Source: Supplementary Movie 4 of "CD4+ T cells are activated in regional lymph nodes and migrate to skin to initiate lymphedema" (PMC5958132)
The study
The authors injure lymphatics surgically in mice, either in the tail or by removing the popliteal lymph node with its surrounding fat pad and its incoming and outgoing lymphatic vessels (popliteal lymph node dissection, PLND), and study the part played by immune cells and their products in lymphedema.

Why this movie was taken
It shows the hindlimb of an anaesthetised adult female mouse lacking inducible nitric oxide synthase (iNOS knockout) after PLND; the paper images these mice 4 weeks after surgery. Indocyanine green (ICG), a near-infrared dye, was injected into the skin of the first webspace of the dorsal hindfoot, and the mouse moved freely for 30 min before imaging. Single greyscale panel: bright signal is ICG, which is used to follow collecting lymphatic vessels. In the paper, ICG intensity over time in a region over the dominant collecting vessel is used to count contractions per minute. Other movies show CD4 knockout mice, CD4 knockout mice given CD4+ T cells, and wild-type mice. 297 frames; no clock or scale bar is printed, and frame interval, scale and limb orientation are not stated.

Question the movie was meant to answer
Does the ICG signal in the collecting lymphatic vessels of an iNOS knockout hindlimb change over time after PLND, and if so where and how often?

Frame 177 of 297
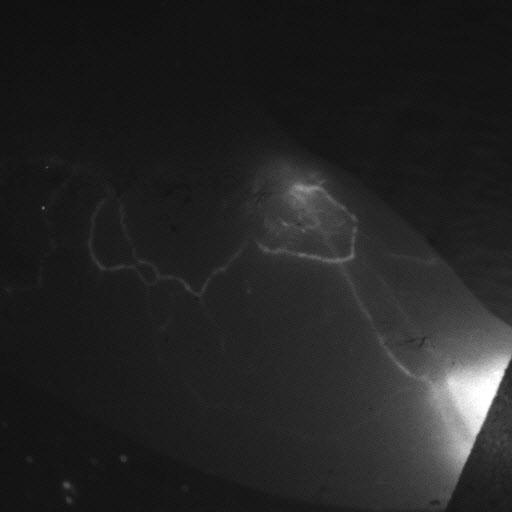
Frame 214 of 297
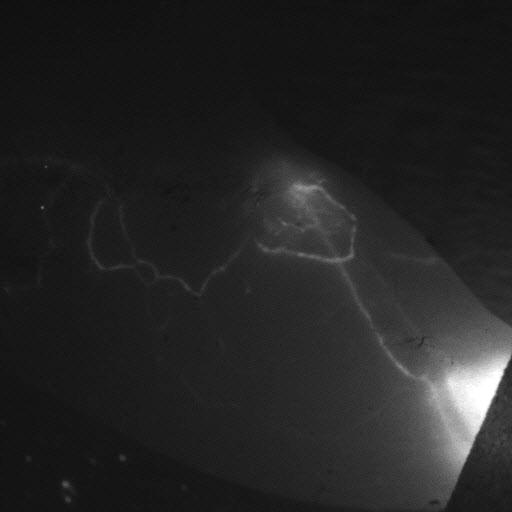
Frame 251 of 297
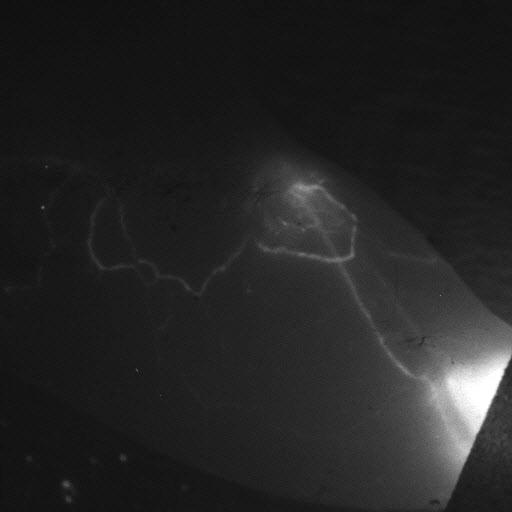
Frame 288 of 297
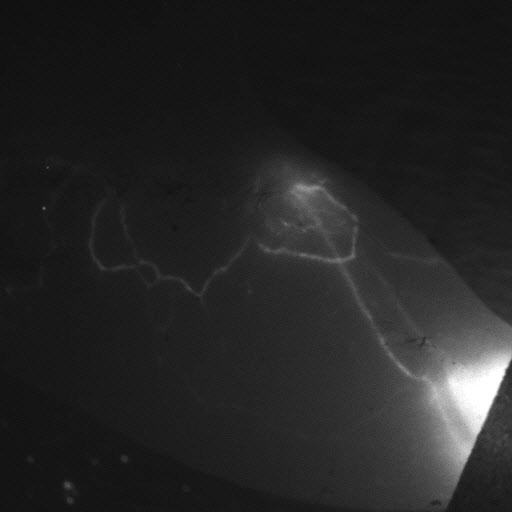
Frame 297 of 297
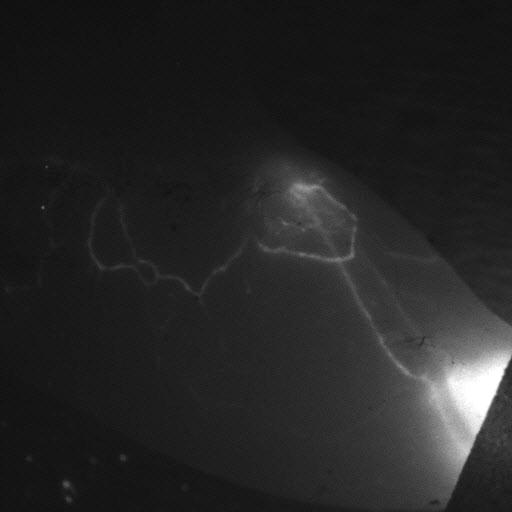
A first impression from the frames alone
A loosely coordinated, fast-beating collector becomes a sparse pump in which one long length empties together. Seen: through frame 103 the loop limb and upper stretch each empty often, commonly two to five frames apart and frequently out of step. From frames 148 to 165 they sometimes empty in the same frame. After frame 208 the upper stretch and the line past the bend empty together at 220, 235, 243, 260, 279 and 289. Known: lymphatic muscle cells are electrically coupled, and filling pressure and flow alter pacing. Inference: the collector may change from several competing pacemakers to one dominant site as it fills, so counting at one spot would give different rates early and late in the same limb. Because iNOS is absent, iNOS-derived NO cannot cause this change. Most beats last about one frame, so undersampling could distort the early rate.

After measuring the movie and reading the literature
Lymph vessel segments fall silent; remaining pump slows
In one leg of one iNOS-lacking mouse, a lymph vessel rising from the foot begins as three neighbouring stretches beating at their own times, then the two stretches nearest the foot nearly stop emptying and the next stretch slows about threefold while its dye signal doubles; the cause was not tested.

Part of the claim fails. The upper stretch and the line past the bend do not begin to empty together late in the movie; they were synchronous from the start (r about 0.8). No cause can be tested here, because flow, pressure, NO and anaesthetic depth were not recorded.

What is seen, in one collector of one mouse, is a loss of pumps. A space-time plot shows three units with fixed borders: a foot-side piece, the loop limb, and a long proximal unit. Comparing frames before and after 208, the loop limb falls from 32 emptyings to 1, the foot-side piece from 23 to 2, and the proximal unit from 48 to 7, or 23.5 to 7.8 per 100 frames. Motion at the seven late beats is at most 0.05 pixel. The early rate is less certain: dips last one frame, and a stricter detector finds only 10-16 per 100 frames.

Coordination changes in stages. Early loop-limb and proximal beats coincide no more than chance. At 119-165 all five loop-limb beats coincide with proximal beats, against four of 21 before, with a cut chosen after seeing the data. The loop limb then falls silent. At 166-207 the proximal unit follows five of six foot-side beats (p=0.026), but none of nine and two of eight earlier. Six of seven late proximal beats are followed by brightening of the next vessel.

The best guess, about 45%, is a local change in inflow: foot-side segments become conduits, and the proximal unit, without upstream pulses or under steadier flow, beats slowly. Imposed flow slows rat vessels, and models allow upstream triggering. Against this, the proximal unit beat fast early without following the foot-side piece, and Movie 1 slows without distal drop-out. A second collector in the limb shows no fall (11 then 5 joint events, equal per frame), but it is noisy and only weakly argues against anaesthesia. A dominant pacemaker chosen by filling is less likely: width barely changes, and pressure usually raises frequency.

The full sequence appears in none of three other movies; late proximal slowing appears in one. The paper's own iNOS KO trace slows over ten minutes (Fig. 6f), though the passages read report only a mean. The nearest paper, PMC7600536, already describes dominant and recruited pacemakers. What is left is a single in vivo example, and a caution that a one-region count depends on segment and minute.

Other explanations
1. Deepening anaesthesia (about 15%). For: not logged; segments could differ in sensitivity. Against: second collector 5.4 v 5.6 joint events per 100 frames, but that control is noisy.
2. Filling pressure selecting a dominant pacemaker (15%). For: dye level doubles; five joint D-u beats. Against: width barely changes; raised pressure normally raises frequency and recruits pacemakers; u and l were always synchronous.
3. Undersampling or changed frame interval (10% for the slowing; likely for the exact early rate). For: one-frame dips, 2-5 frame intervals, detector-dependent early count. Against: 7-frame refill between late beats, still one-frame dips.
4. Dye-level detection bias (under 5%): brighter dye should reveal more beats, yet fewer are seen; 161 of 193 injected dips recovered.
5. Limb motion (about 0): at most 0.05 px at the late dips.
6. Local ICG or light effect on the heavily loaded vessel (about 10%). Not testable here.

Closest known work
NEAREST: PMC7600536 (opened): mouse popliteal collectors in vivo and ex vivo; contractions are normally entrained by a dominant pacemaker, and raised downstream pressure recruits pacemakers and raises frequency. Same: space-time maps, number of pacing sites. Differs: controlled pressure, fast imaging, opposite frequency change. Left as new: one in vivo example of foot-side drop-out with slowing of the next unit in an iNOS-null limb.
PMC12148206 (opened): imposed flow slows short rat mesenteric segments (54%, L-NAME sensitive); ex vivo vessels tend to be more entrained than in vivo. Same: flow-type slowing. Differs: ex vivo rat.
PMC5147819 (opened): model in which stretch-calcium and shear-NO oscillators interact and upstream lymph can trigger a beat. Differs: simulation.
PMC6854801 (search opening only): iNOS-null TNF arthritis mice. PMC10495419 (search opening only): ICG bleaching and quenching caution.

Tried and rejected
Rejected: late onset of u-l coordination (r about 0.8 throughout); distension as cause (no clear widening); detection bias, late aliasing and limb motion. Corrected: my earlier statement that every d0 beat brightens u is wrong (5 of 7; D 7 of 7), and the second collector is a weaker control than I said. Rejected: prominence-only D dips after 173, which follow upward pulses. Not achieved: matching Fig. 6f to this movie for a time scale. The collateral in Movie 2 and the second vessel in Movie 3 gave no usable beats. Cannot be run: pressure, flow, NO or anaesthesia tests, or a second iNOS KO movie.

